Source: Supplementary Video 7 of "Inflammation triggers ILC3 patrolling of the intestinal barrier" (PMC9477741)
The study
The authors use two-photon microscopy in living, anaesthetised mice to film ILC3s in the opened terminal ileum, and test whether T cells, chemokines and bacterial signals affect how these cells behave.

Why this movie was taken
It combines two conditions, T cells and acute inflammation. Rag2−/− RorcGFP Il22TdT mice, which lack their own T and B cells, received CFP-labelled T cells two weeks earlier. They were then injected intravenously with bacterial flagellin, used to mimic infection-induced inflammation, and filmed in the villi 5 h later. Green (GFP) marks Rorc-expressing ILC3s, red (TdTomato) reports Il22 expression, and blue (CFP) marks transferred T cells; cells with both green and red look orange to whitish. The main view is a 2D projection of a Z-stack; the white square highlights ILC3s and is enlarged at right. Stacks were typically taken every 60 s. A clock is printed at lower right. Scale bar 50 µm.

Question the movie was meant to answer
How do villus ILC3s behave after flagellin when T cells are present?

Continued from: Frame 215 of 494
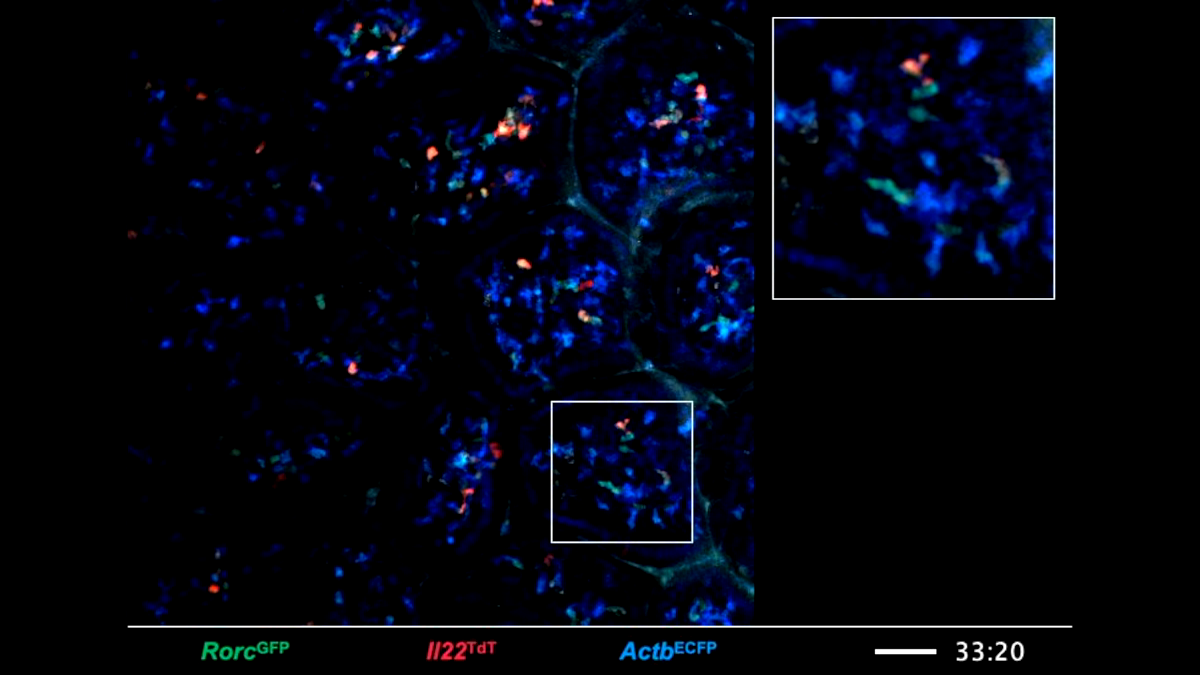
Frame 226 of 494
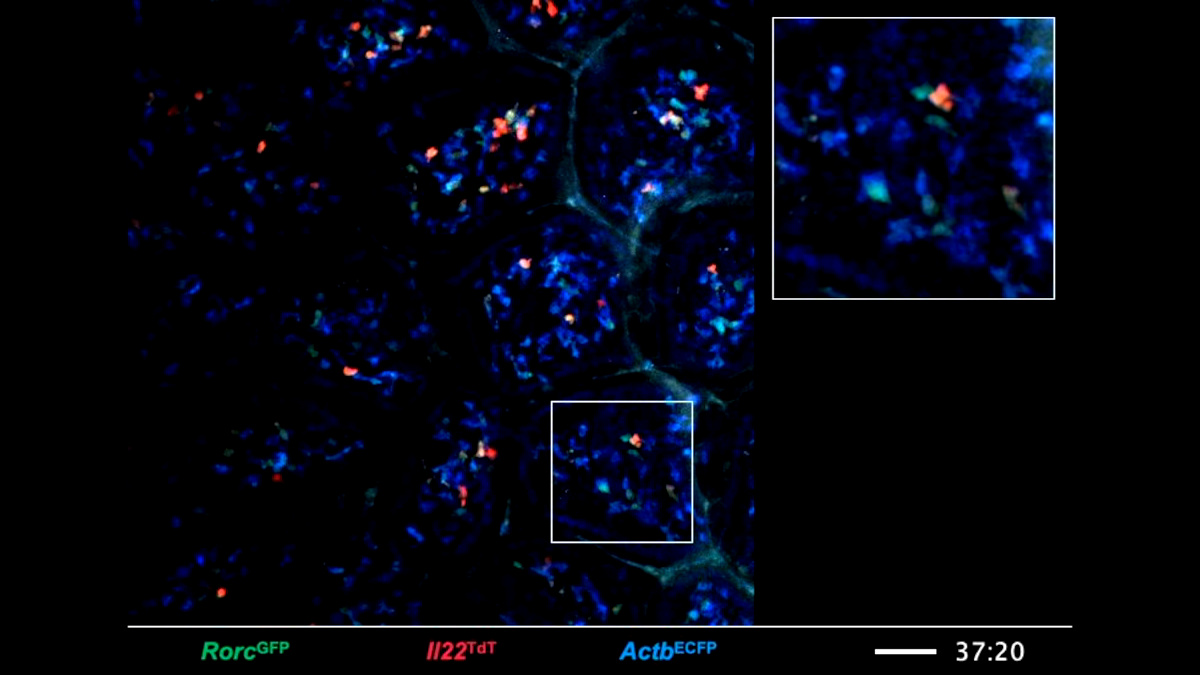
The motile ILC3s in the enlarged villus are mostly slowing and reshaping, the pause phase of the stop-and-go crawling seen before. The TdTomato-rich cell makes a last short run, about 10 µm by 34:40 (near 7 µm/min), then covers only about 6 µm more while compacting. It moves around a GFP-only ILC3 that barely shifts, ending beside it, so tissue drift cannot explain the run, and the association I noted earlier does not hold it still.

The brightest GFP-only ILC3 stops after its crawl and rounds up within about 5 µm. It has probably withdrawn its protrusions to reorient, and its stronger signal fits compaction better than more Rorc expression. T cells lie over or beside it, but since they also surrounded it while it moved, they need not be the cause.

The paler Il22-reporting ILC3 creeps about 11 µm, bending and straightening as it passes a T cell. Meanwhile, the T cell cluster at the villus centre breaks up, so any T cell contacts there are probably short-lived.

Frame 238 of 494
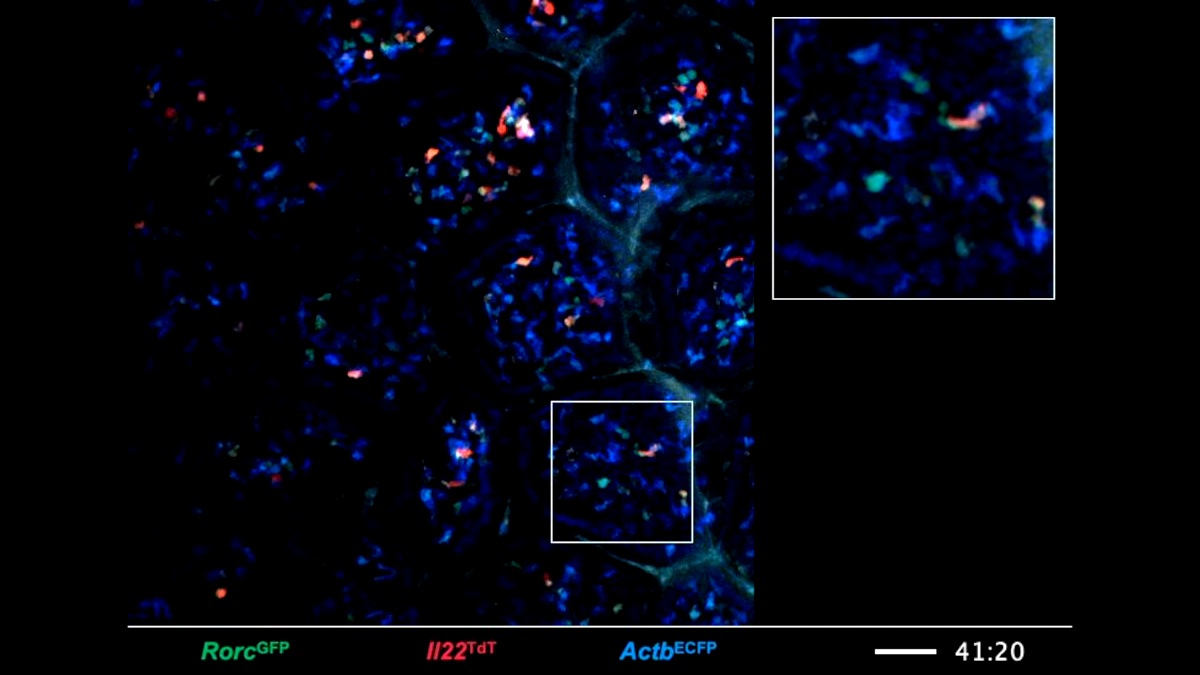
The Il22-reporting ILC3s alternate runs and pauses out of step, so each probably sets its own rhythm. The paler one runs about 12 µm to the villus margin by 38:40 (near 9 µm/min), then stays there, rounding up by 40:00 before re-extending. The TdTomato-rich cell waits until 38:40, then moves about 10 µm in 80 s and stretches out. It leaves one GFP-only ILC3 and comes to lie over another, so its paler look at 40:00 is probably overlap, not a reporter change.

The brightest GFP-only ILC3 remains rounded within about 3 µm even as T cells move off it, so local T cell contact is unlikely to be what keeps it paused. A dimmer GFP-only ILC3 deeper in the villus appears to creep about 11 µm, fastest early on.

Crawling is not confined to this villus: an Il22-reporting ILC3 in a neighbouring one elongates and advances about 19 µm. Stop-and-go patrolling therefore continues among T cells.

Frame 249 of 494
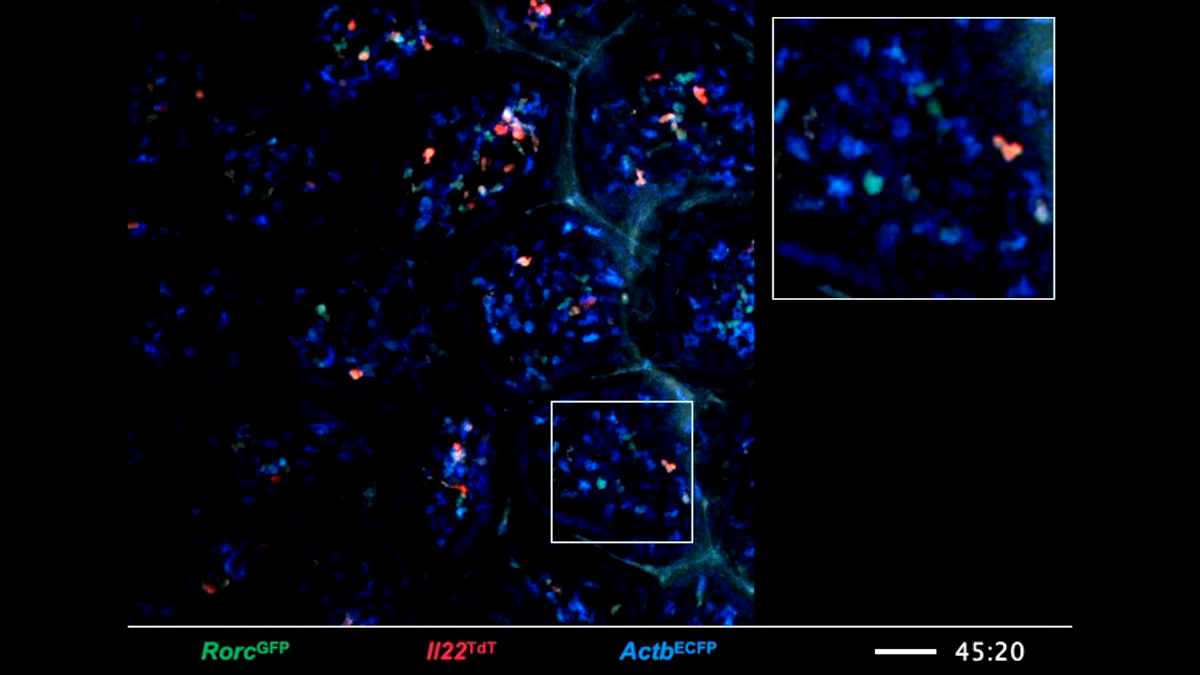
The TdTomato-rich ILC3 keeps broadly the heading of its recent crawling and travels about 20 µm on to the villus margin. It is therefore crossing from one stretch of the margin to another rather than turning back the way it came, which fits local surveillance but is not a reversal. It covers about 13 µm by 42:40 (near 10 µm/min) while its stretched body becomes a many-armed form, then slows to about 3 µm/min as it narrows and compacts into lobes. Competing protrusions were probably pulled back as it lost traction. The GFP-only ILC3 it overlay is left behind and stays put once uncovered, so lasting adhesion does not set its path, and the rounded GFP-only ILC3 shifts only 1–2 µm, so neither does drift.

The paler ILC3 remains at the margin, shifting about 5 µm and back. Its whiter look at 45:20 probably reflects overlap with a T cell, not loss of Il22 reporter. The brightest GFP-only ILC3 is still paused as T cells rearrange around it. The dimmer, deeper one shifts about 10 µm by 44:00, then overlaps CFP signal, so its later path is uncertain.

In a neighbouring villus, a double-positive ILC3 reshapes in place, so motility remains uneven.

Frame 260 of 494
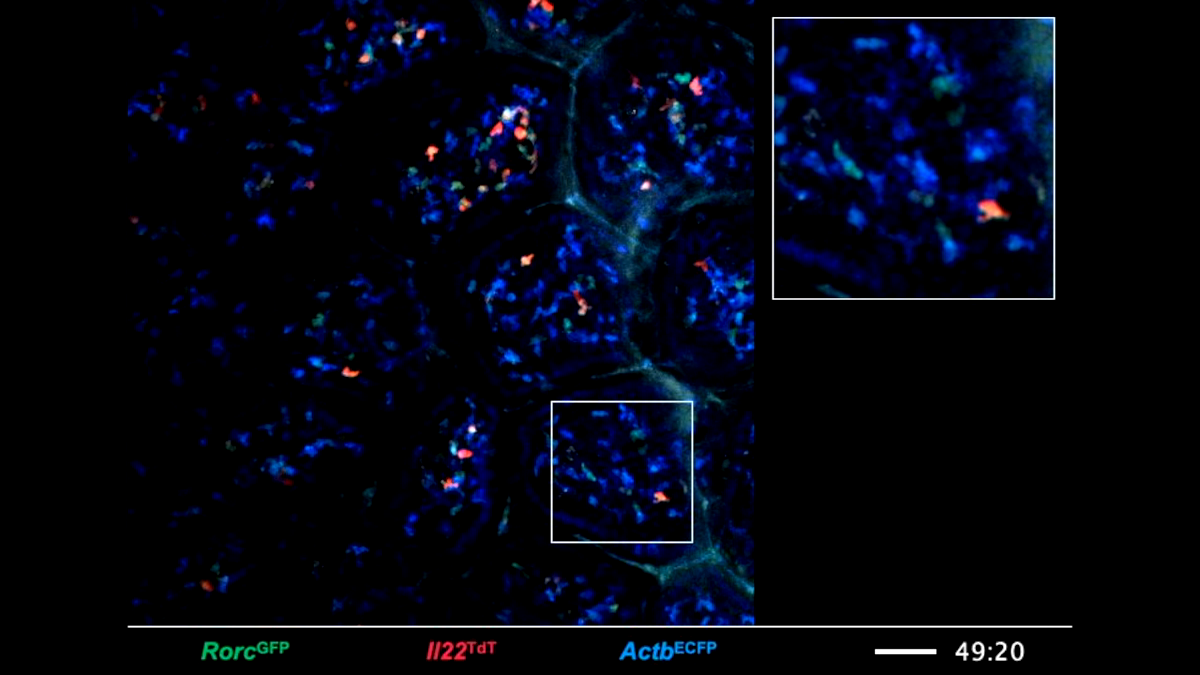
The brightest GFP-only ILC3 ends its long pause, so its rounded state was a reversible resting phase rather than loss of motility. It stays compact until 46:40, then polarises into a slender body and crawls about 12 µm by 49:20, near 5 µm/min. Rounded and elongated forms in this cell therefore track pausing and crawling, probably as cortical actin is repolarised into one dominant front.

The TdTomato-rich ILC3 speeds up again, covering about 25 µm in 4 min. It follows the villus margin, stretching into a forked body by 48:00 near the paler cell, then turns inward and compacts with ragged protrusions. This looks like edge surveillance followed by re-entry, though a local cue cannot be excluded.

The paler ILC3 thins and dims at the margin, perhaps leaving the imaged depth. The deeper GFP-only cell barely shifts, so drift cannot explain these runs. T cells keep rearranging, and a double-positive ILC3 in the neighbouring villus reshapes without going far.

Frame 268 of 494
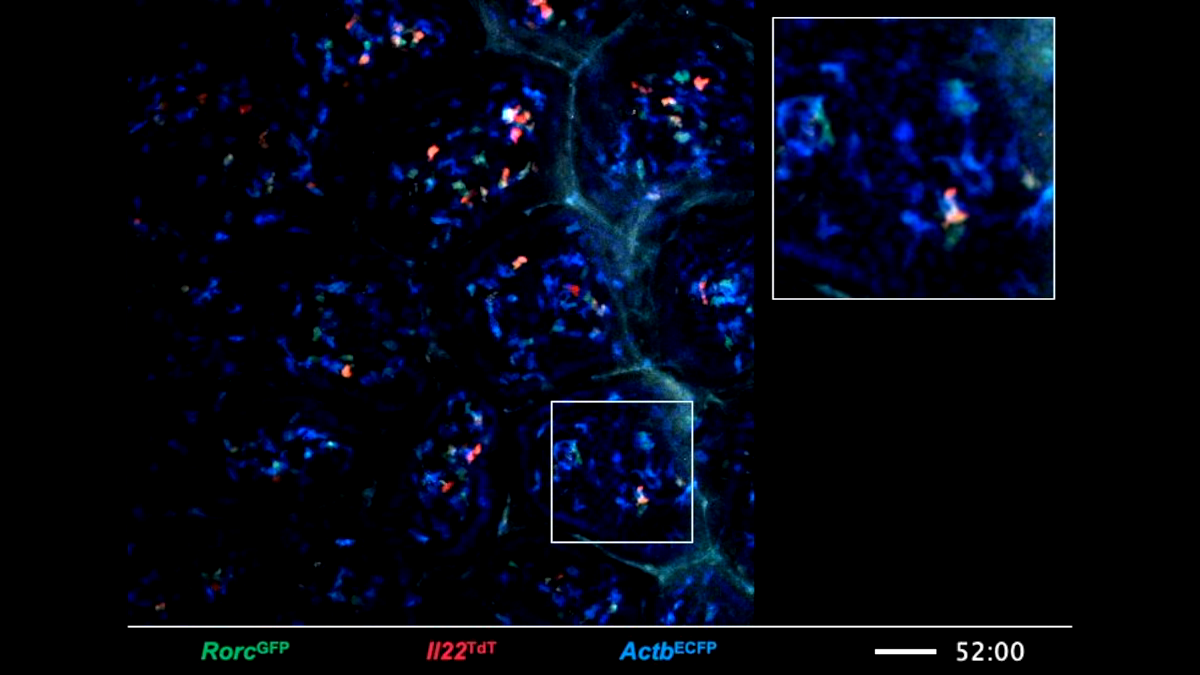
The two most motile ILC3s in the enlarged villus keep crawling, apparently heading for different T cell-occupied regions. The TdTomato-rich cell continues inward for about 16 µm, near 7 µm/min until 50:40 while slender along its path, then near 5 µm/min. By 52:00 it has turned across that path into two lobes around CFP signal, next to a GFP-only ILC3 that barely shifts, so drift is unlikely. It is probably squeezing around or lying over a T cell, with its lobes as competing fronts.

The brightest GFP-only ILC3 runs about 13 µm by 50:40 (near 10 µm/min), then mostly slows and bends along a ring of T cell signal. The ring may enclose an unlabelled structure such as a vessel, which could guide both cell types.

The paler ILC3 brightens again at the margin, so my suggestion that it might be leaving was wrong, or its excursion was brief.

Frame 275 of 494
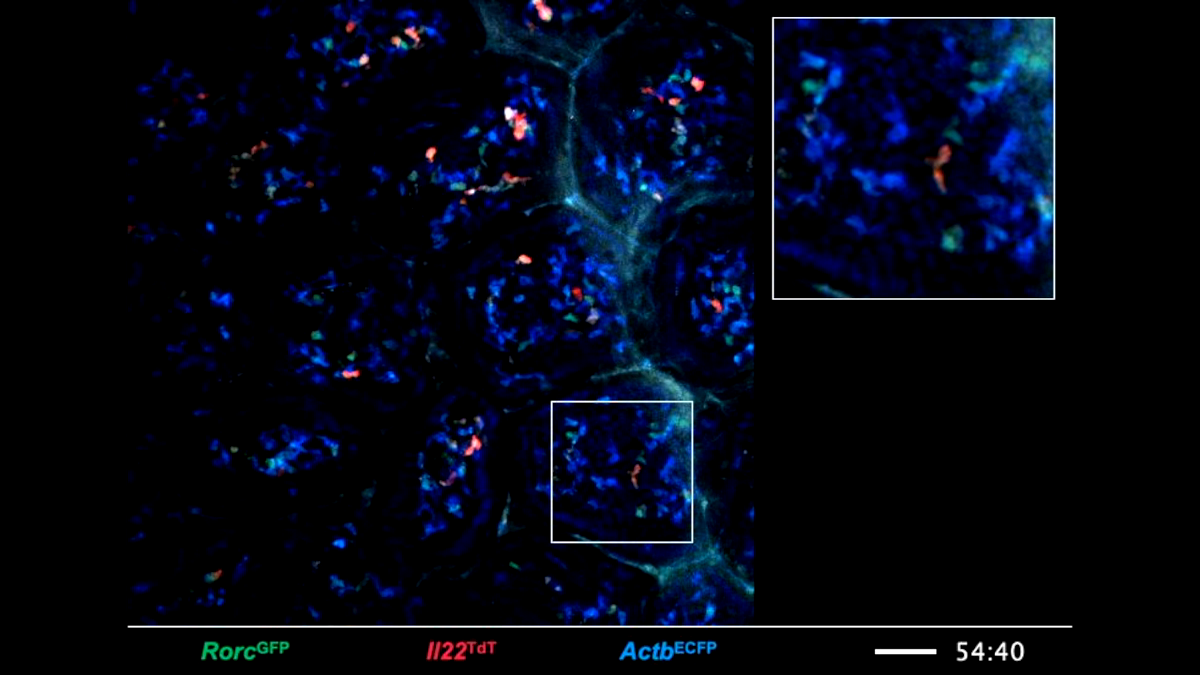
The TdTomato-rich ILC3 frees itself from the T cell signal it overlapped and keeps crawling, so that encounter was brief and did not arrest it. It first contracts into a compact, pointed body at about 6 µm/min, then speeds to about 9 µm/min as it stretches into a slender, branched one, covering about 19 µm toward the villus centre. The acceleration comes with the change from compact to elongated. Probably one of its competing lobes became the front and the rest of the cell was pulled through. The GFP-only ILC3 it leaves behind barely shifts, so drift is excluded.

The T cell ring near the brightest GFP-only ILC3 opens up by 53:20, which weakens my idea that it enclosed a guiding vessel. That ILC3 may have run about 20 µm along the villus edge by then before compacting, but the large jump makes its identity uncertain. The paler ILC3 is lost at 53:20; pale signal at the margin at 54:40 may be it overlapping a T cell.

In a villus farther away, double-positive ILC3 signal draws out into a line about 50 µm long, probably several stretched cells end to end.

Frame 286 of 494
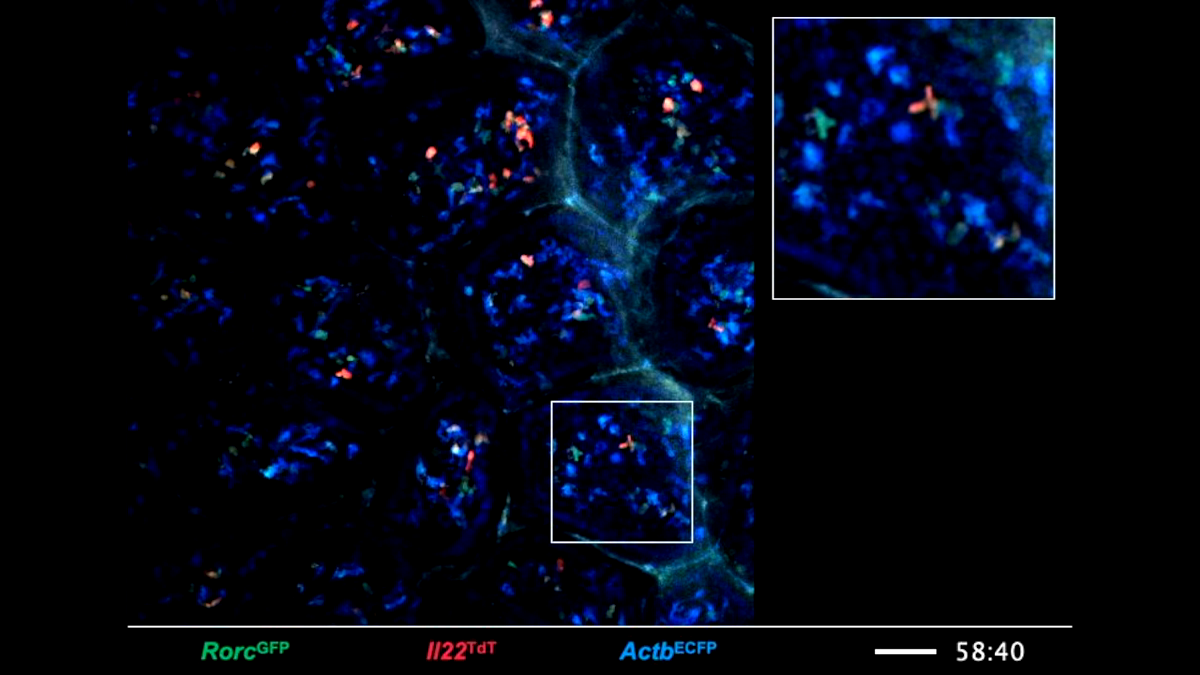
The TdTomato-rich ILC3 keeps crawling across the villus core, covering about 27 µm in 4 min. It curls up at roughly 5 µm/min until 56:00, speeds to about 9 µm/min as it stretches into a sinuous body, then slows slightly and becomes three-armed at 58:40, beside CFP and GFP signal. Its several arms are probably competing fronts at a point where it must choose a new path. A GFP-only ILC3 deeper in the villus forks and narrows but stays within a few micrometres, so drift cannot explain the run.

The paler ILC3 probably never left the margin: pale signal among T cells there moves about 20 µm and emerges by 58:40 as a forked double-positive cell. T cell crowding hid it rather than stopping it.

The probable brightest GFP-only ILC3 shifts about 10 µm by 56:00, then extends arms with little travel; its identity remains uncertain.

In the farther villus, the 50 µm line resolves into separate bodies, supporting several cells end to end.

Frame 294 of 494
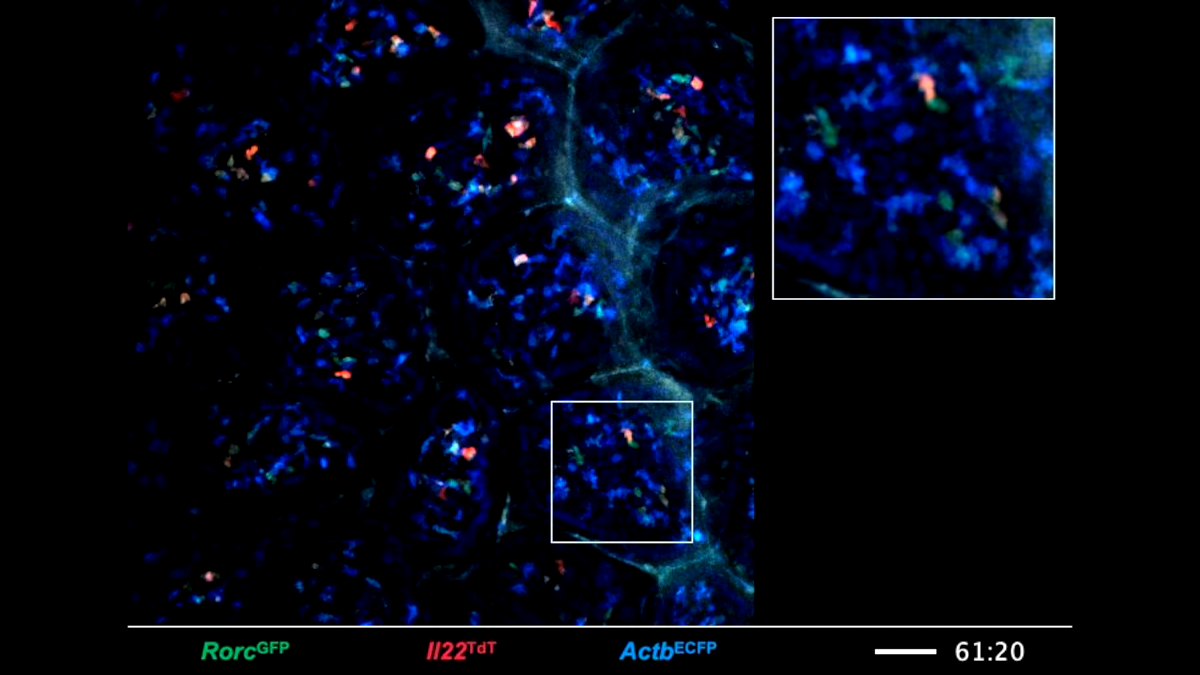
The TdTomato-rich ILC3 ends its run and resolves its competing fronts without setting off again. Between 58:40 and 60:00 its three-armed body loses the side arm and becomes a single bar, then compacts slightly. It advances only about 6 µm, near 2–3 µm/min, alongside or over a GFP-positive ILC3 that keeps its place. Choosing one axis is therefore not enough for fast crawling; the cell may be held in a tight space or still lack traction.

The paler ILC3 instead resumes travel, moving about 12 µm along the margin, first near 3 and then near 6 µm/min, as it draws out into a slender, two-lobed form. Two nearby GFP-only ILC3s shift only a few micrometres while T cells disperse around them, so neither drift nor release from T cell crowding alone explains its movement. A third, many-armed GFP-only ILC3 across the villus narrows almost in place, probably withdrawing side protrusions.

In the villus alongside, an elongated TdTomato-bright ILC3 rounds up locally, so runs and pauses remain unsynchronised.

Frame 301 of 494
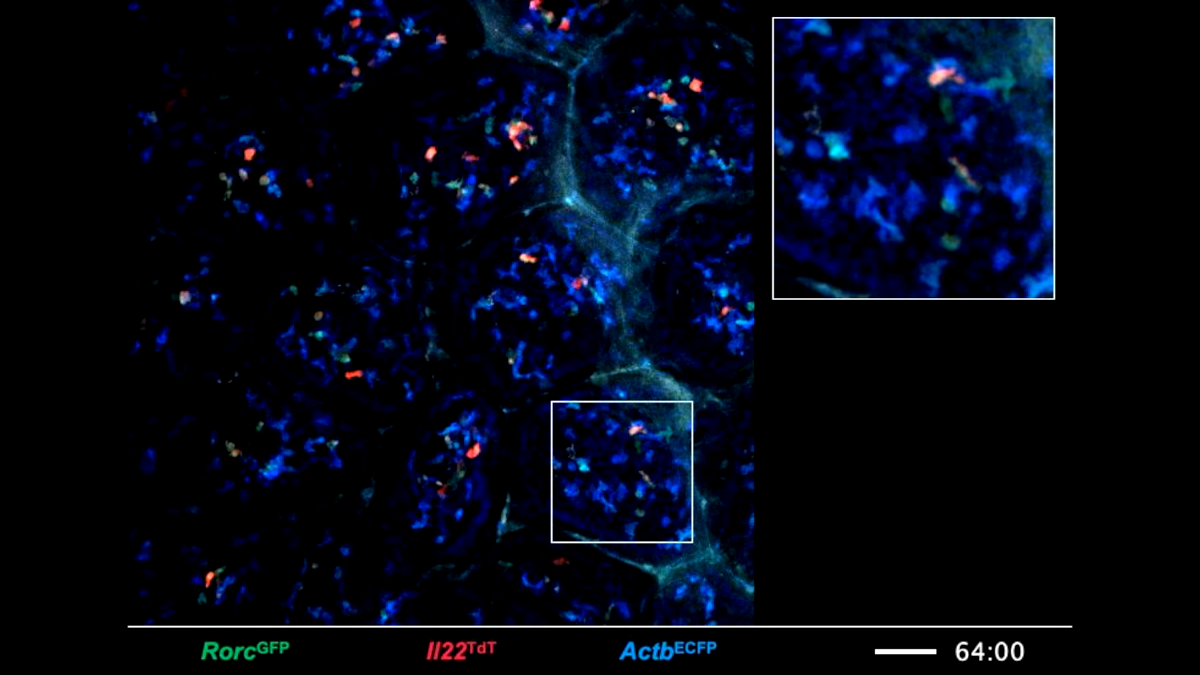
The paler Il22-reporting ILC3 leaves the villus margin and makes its own inward run, so both tracked cells have now visited the edge and returned, which supports repeated local surveillance. It first compacts over T cell signal, moving about 7 µm by 62:40 (near 5 µm/min), then stretches into a thin body and covers about 17 µm in the next 80 s, near 12 µm/min. Probably its competing protrusions gave way to one dominant front. Two nearby GFP-only ILC3s end within a few micrometres of where they began, so drift cannot explain this.

The TdTomato-rich ILC3 creeps about 9 µm outward at 3–4 µm/min, turns its long axis and separates from the GFP-positive ILC3 it lay against. That neighbour was not holding it permanently.

Across the villus, a GFP-only ILC3 shifts about 8 µm, then rounds up over CFP signal; its altered look is probably T cell overlap. Double-positive ILC3s in neighbouring villi mostly lengthen or reshape locally, so motility remains uneven.

